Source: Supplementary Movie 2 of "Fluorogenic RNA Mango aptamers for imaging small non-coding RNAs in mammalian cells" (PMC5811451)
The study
The authors select new RNA Mango aptamers, short RNA tags that make the dye TO1-Biotin fluoresce when they bind it, and test them as tags on small non-coding RNAs in cultured human HEK293T cells.

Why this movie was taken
It is the control for live imaging of Mango-tagged 5S ribosomal RNA. The cells were transfected directly, using a lipofectamine-based reagent, with 5S-F30-Control RNA (5S RNA with the F30 folding scaffold but no functional Mango) pre-incubated with TO1-Biotin at a 2:1 dye-to-RNA ratio. Yellow is the TO1-Biotin signal. Blue is EBFP2-H2B, a fluorescent histone from a plasmid transfected 24 h earlier, used to show the nuclear boundary; cells that did not take up the plasmid may lack blue. Single wide-field view of live cells at 37 °C, 200 ms per frame, played at 5 frames per second; the printed clock runs from 00:00 to 00:19 (read as min:s). Scale bar 10 µm.

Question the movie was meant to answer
What TO1-Biotin signal, if any, is seen in live cells given the control RNA, where is it, and does it change or move over time?

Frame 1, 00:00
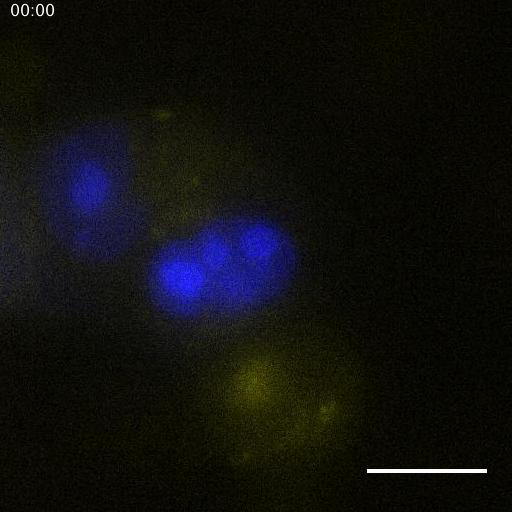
These HEK293T cells have been given 5S ribosomal RNA carrying the F30 scaffold but no working Mango, together with TO1-Biotin. Free TO1-Biotin is dim because its two ring systems rotate and dissipate the excitation energy; Mango holds them rigid and makes the dye fluoresce. Endogenous 5S RNA is made by RNA polymerase III in the nucleus, binds ribosomal proteins such as uL18 (L5), and joins the large ribosomal subunit in the nucleolus. The control asks how much signal, and of what kind, arises without Mango.

At the start, TO1-Biotin gives only weak fluorescence: a thin haze beside the labelled nuclei and a stronger, blurred patch with a few faint puncta in what is probably a neighbouring cell without EBFP2-H2B. The puncta could be lipid-RNA-dye complexes held in endosomes, and the haze dye bound nonspecifically or cellular autofluorescence; wide-field blur prevents a firm assignment. No distinct TO1-Biotin foci stand out inside the EBFP2-H2B nuclei. The histone marks at least two nuclear areas, the brighter one elongated and possibly two touching nuclei, with intense rounded patches inside. These may be compact chromatin or overexpressed histone gathered in nucleoli; without a nucleolar marker I can't tell. One frame says nothing yet about movement.

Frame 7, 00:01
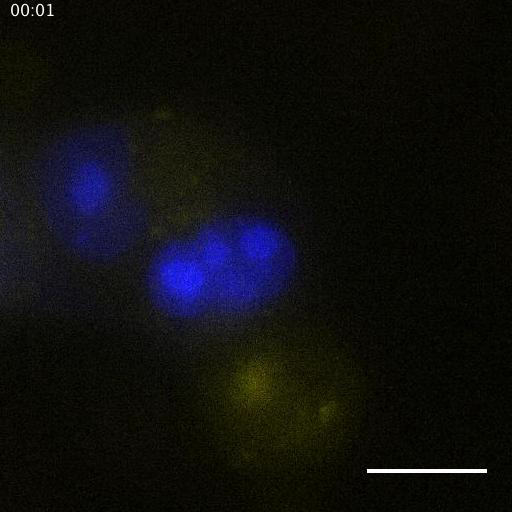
Over this first second the cells hold steady: TO1-Biotin stays weak, and no new foci appear inside the EBFP2-H2B nuclei or in the surrounding cytoplasm. The brighter punctum in the cell without visible EBFP2-H2B, and the faint one near the edge of the haze, keep their places to within a fraction of a micrometre. Small changes in their outline are no larger than the noise.

That stillness argues against free RNA-dye molecules, which would spread over micrometres in a second and blur into haze. It fits cargo held in something large or tethered, probably endosomes or lipid-RNA aggregates stuck to the cell. In other cells, motor-driven endosomes often travel about a micrometre per second, so any endosomes here are pausing, but one second is too short to call them immobile. TO1-Biotin has already faded by about 5% in the haze, whereas EBFP2-H2B keeps exactly the same brightness. The nuclei may therefore be a single still laid under the TO1-Biotin series; if so, they mark where the boundaries were but say nothing about chromatin movement.

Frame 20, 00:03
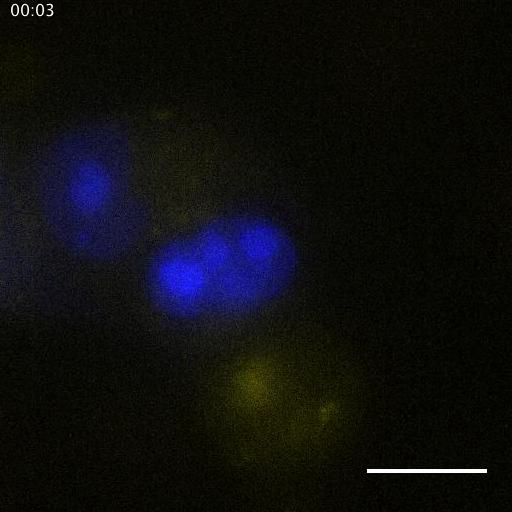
The cells make no visible change in how they distribute the control RNA and dye. In the cell without EBFP2-H2B, the broad TO1-Biotin patch and the small punctum beside it stay within about a fifth of a micrometre of where they were, and the punctum at the edge of the haze is also still there. Three seconds without a directed run strengthens the case for tethered or paused cargo, though endosomes in other cells can pause longer than this.

TO1-Biotin keeps dimming, by about 9% in the haze and 5% in the broad patch over this interval. The probable cause is photobleaching under continuous illumination, since nothing visibly leaves the cell, but a small focus drift could do the same. The broad patch can't be assigned to nucleus or cytoplasm, because that cell lacks the histone boundary. No distinct TO1-Biotin foci build up in the marked nuclei. EBFP2-H2B again shows no fading or shift, as expected if the nuclei are one still image.

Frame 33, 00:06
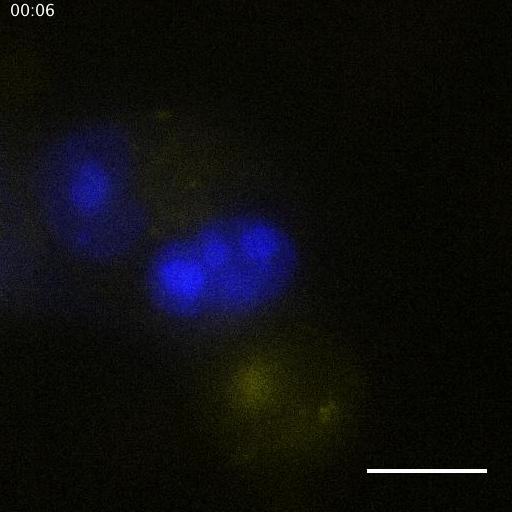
The cells still hold most of their TO1-Biotin cargo in place. In the cell without EBFP2-H2B, the small punctum is lobed, as if two or three vesicles or aggregates sit about 0.7 µm apart, and it makes no directed run; the spot at the edge of the haze also stays put. Several fainter particles sit within the haze beside and between the marked nuclei. They recur at the same places second after second, so they are probably held vesicles or aggregates and not noise. One of them, near the brighter nucleus, shifts inward by about 0.3 µm, which is more like crowded jostling or a short tug than a run.

The haze dims by about 7% and the broad patch by about 4%, and the puncta fade too while staying sharp. That favours photobleaching over focus drift, though dye loss from weak binding sites remains possible. No burst spreads from a punctum, but this can't rule out endosomal escape: without Mango, released RNA would give the dye little reason to light up. The marked nuclei still gain no distinct TO1-Biotin foci.

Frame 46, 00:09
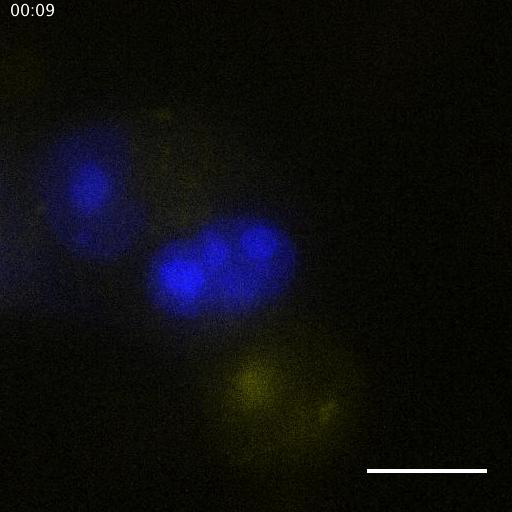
A cell with a marked nucleus now moves a piece of cargo. Within the haze, a faint TO1-Biotin particle travels steadily inward, toward the brighter nucleus, covering roughly 0.7 µm at about 0.3 µm/s. Free diffusion would wander and blur, so this straight, sustained path probably means a vesicle pulled along a microtubule. Inward runs of early endosomes in other cells are mostly driven by dynein (PMC3167862), but no motor, microtubule or endosome is marked here, and an autofluorescent lysosome could look the same.

Other particles in the haze stay near their places. One above the moving particle, farther from the nucleus, becomes clearer and creeps by only about 0.3 µm. The one that had shifted near the brighter nucleus loses about half its contrast, by leaving focus, bleaching or shedding dye. In the cell without EBFP2-H2B, the lobed punctum keeps its place, and so does the spot at the edge of the haze. TO1-Biotin dims by another 6% in the haze, and the marked nuclei gain no distinct foci, so Mango-independent dye signal is not concentrating there.

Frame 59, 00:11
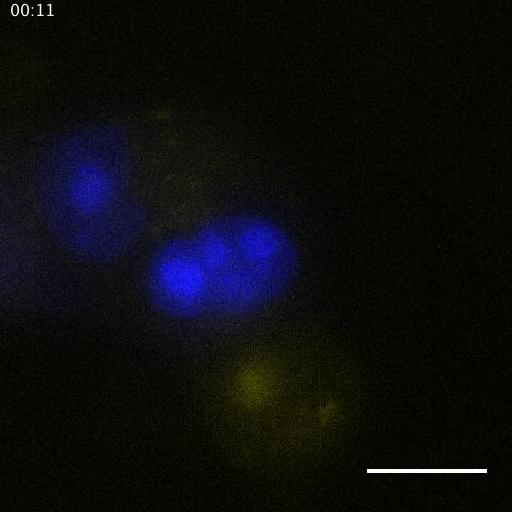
The cell with the haze is moving cargo in both directions. The faint TO1-Biotin particle that was heading toward the brighter nucleus continues inward for about another 0.8 µm at a similar speed. A second particle, nearer the cell edge, instead moves outward by about 1 µm in roughly 1.5 s and then stops. Opposite runs seconds apart, with a stop at the end of one, fit vesicles carried along microtubules by opposing motors, probably dynein inward and kinesin outward. Early endosomes in other cells alternate such runs with long rests (PMC3167862). These particles are too dim to say whether they carry control RNA, dye alone or natural autofluorescence.

The brightest cargo stays held. The lobed punctum in the cell without EBFP2-H2B and the spot at the edge of the haze remain within about 0.2 µm of their starting positions after eleven seconds. That implies effective diffusion of roughly 0.001 µm²/s or less, which fits a tethered or crowded endosome or aggregate. TO1-Biotin still dims, by 6-7% in the haze and about 3% in the broad patch. The marked nuclei gain no distinct TO1-Biotin foci.

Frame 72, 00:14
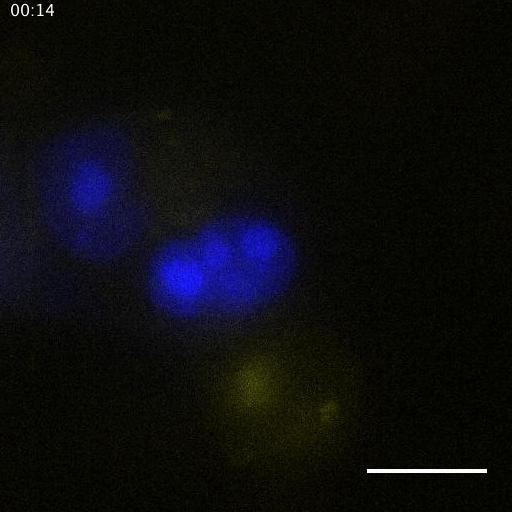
Cargo movement in the haze dies down. The particle that was travelling toward the brighter nucleus goes only about another 0.2 µm in the first second and then is lost, probably because it bleaches, leaves focus or merges into the haze. The one that ran outward now sits still near the cell edge. A run followed by a long rest is typical of endosomes in other cells, which bind and release their tracks, but the carrier here remains unidentified.

The lobed punctum in the cell without EBFP2-H2B and the spot at the edge of the haze keep their places, which extends the evidence for confined cargo to about fourteen seconds. The lobes of the punctum stay the same distance apart, so its changing outline in single frames is noise and not vesicles moving against each other. Neither punctum spreads or suddenly empties.

A small histone spot low in the dimmer nucleus carries no TO1-Biotin signal that stands out from noise. The control RNA still shows no progressive nuclear build-up of dye signal, though RNA that the dye doesn't light up could move unseen.

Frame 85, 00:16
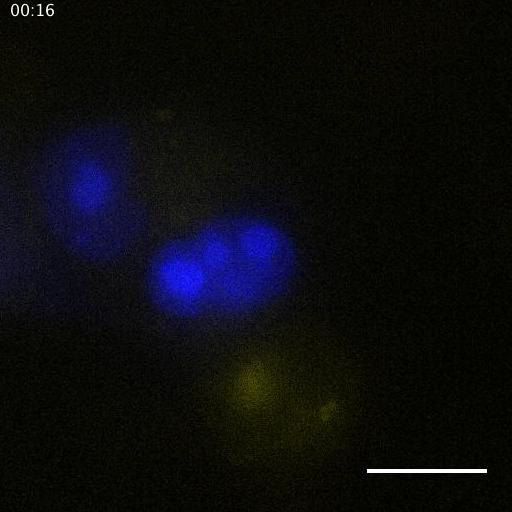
The cells hold the TO1-Biotin signal where it is. The particle that ran outward earlier stays at its stopping place near the cell edge and grows fainter. In the cell without EBFP2-H2B, the lobed punctum shows no net displacement after about sixteen seconds, and the spot at the edge of the haze is fainter but still in place. Neither suddenly empties or makes a directed run, so tethered endosomes or lipid-RNA aggregates remain the best guess.

The broad patch in the same cell also persists. At roughly 3-4 µm it is smaller than the marked nuclei, so it is unlikely to be dye filling a whole nucleus. It could be clustered endosomes near the nucleus, an out-of-focus aggregate, or dye weakly bound to RNA in a nucleolus. Thiazole orange itself binds cellular RNA and DNA but gave a diffuse nuclear signal in other cells, with clear nucleolar staining only after linkage to neomycin (PMC11973503), so a nucleolus is possible but not the obvious choice. The marked nuclei show no comparable patch, though those cells may simply have taken up less dye.

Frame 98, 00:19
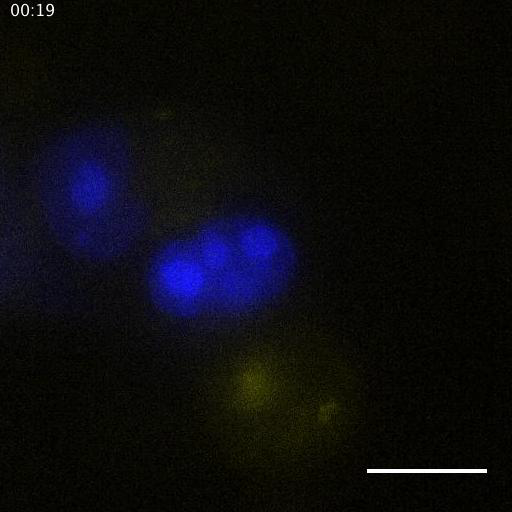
The cells end with most of their TO1-Biotin cargo at rest. The lobed punctum in the cell without EBFP2-H2B and the faint spot at the edge of the haze have stayed within about 0.2 µm for nineteen seconds, while the haze particle that ran outward has faded almost into the background. Since the start, the haze has lost nearly 40% of its signal, the glow of the unmarked cell about 30% and the broad patch about 20%. Smooth, slowing loss across separate cells fits photobleaching. The patch may fade least because its dye is better protected or exchanges with unlit dye. The marked nuclei gain no clear TO1-Biotin focus.

One caution: the weak glow around the patch and lobed punctum is about 12-14 µm across, similar to the longer marked nuclear area. It could therefore be a rounded cell, or a nucleus with dye weakly bound in a nucleolus, so endosomes are only one possibility for that punctum. A stressed cell with a leaky membrane might also take up more dye.

For this control, the background without Mango is weak, uneven between cells and mostly static, apart from a few dim moving particles. Because unlit RNA is invisible, this doesn't show that the control RNA itself is immobile or absent from nuclei.

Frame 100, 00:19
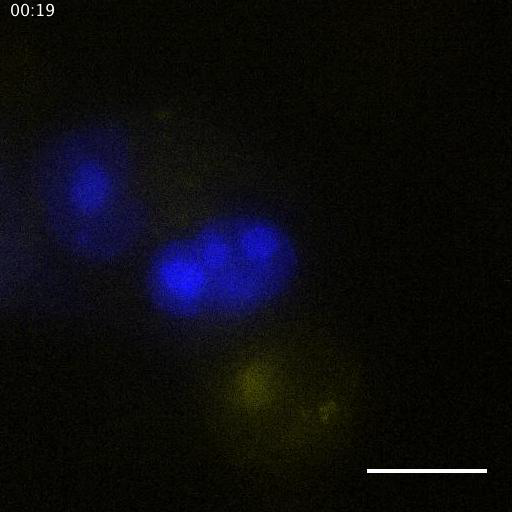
The cells do nothing new in these last fractions of a second. In the cell without EBFP2-H2B, the lobed punctum and the broad TO1-Biotin patch stay in place, as does the faint spot at the edge of the haze, and the marked nuclei still show no distinct TO1-Biotin focus. A weak speck about 2 µm from the lobed punctum, toward the patch, is also still there. It has held that position since the start, so it is probably another tethered vesicle or aggregate, and not cargo splitting off or being released.

EBFP2-H2B has not faded or shifted at all while TO1-Biotin has lost 20-40% of its signal, so the nuclei are probably one still image and can't report on chromatin. The control therefore ends with weak, uneven and mostly confined Mango-independent signal, whose compartment in the unmarked cell remains unresolved.

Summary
TO1-Biotin fluoresces strongly when Mango holds its rings rigid. These HEK293T cells received 5S-F30 RNA without working Mango, so any signal should come from weak nonspecific binding, lipid-RNA-dye complexes or autofluorescence. EBFP2-H2B marks the nuclei of some cells.

At 00:00 the cells show a thin haze beside the marked nuclei, with a spot at its edge and fainter particles within it. A cell without visible EBFP2-H2B has a broad patch about 3-4 µm across, a brighter lobed punctum and fainter spots. The lobed punctum and haze-edge spot stay within about 0.2 µm for nineteen seconds, which suggests large or tethered cargo, probably endosomes or aggregates. Two dim haze particles do move: one travels inward about 1.4 µm at 0.3 µm/s (about 00:07 to 00:12), and another runs outward about 1 µm near 00:10, then stops. The spot near the lower margin of the unmarked cell fades by about half but remains. TO1-Biotin falls nearly 40% in the haze and about 20% in the patch, most simply through photobleaching. EBFP2-H2B neither fades nor shifts, so it is probably a single still and can't report chromatin dynamics.

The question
The movie answers most of it. The cells give weak TO1-Biotin signal without functional Mango: diffuse haze beside the marked nuclei, and a patch with puncta in the cell without EBFP2-H2B (00:00). The signal dims steadily. The main puncta do not travel (compare 00:00, 00:11 and 00:19), but two dim haze particles do (00:07 to 00:12). No bright or growing foci appear in the marked nuclei, although wide-field blur could hide a trace.

The paper's Mango III movies show brighter foci: the brightest in Movie 1 starts about five times above its surroundings compared with the lobed punctum here, if both are displayed alike. The compartment in the unmarked cell is unresolved, and the movie cannot show how much RNA entered or where unlit RNA went.

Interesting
1. Dim particles make directed runs without Mango. The paper's Mango III movie also describes static, slow and directed foci, so directed movement alone does not identify Mango-tagged RNA; brightness must be compared too. The motion is clear, the cargo is not. Co-imaging Rab5 or LAMP1 with covalently labelled RNA, a no-dye control for autofluorescence and nocodazole would test it.

2. The TO1-Biotin patch in the unmarked cell is about as large as the histone-rich patches in neighbouring nuclei. It could be dye weakly bound in a nucleolus, clustered endosomes or an aggregate. Confidence is low. A DNA stain, a nucleolar marker such as fibrillarin and confocal sections would place it; a dye-only control would test the need for added RNA.

3. EBFP2-H2B concentrates in a few large, rounded patches. Overexpressed H2B-ECFP gathers in nucleoli in about 35-40% of transfected DLD1 cells (PMC6165600), so nucleoli are plausible here; compact chromatin is the alternative. The pattern is clear, its meaning uncertain. Test with nucleolar and DNA stains, lower plasmid doses and endogenously tagged H2B.

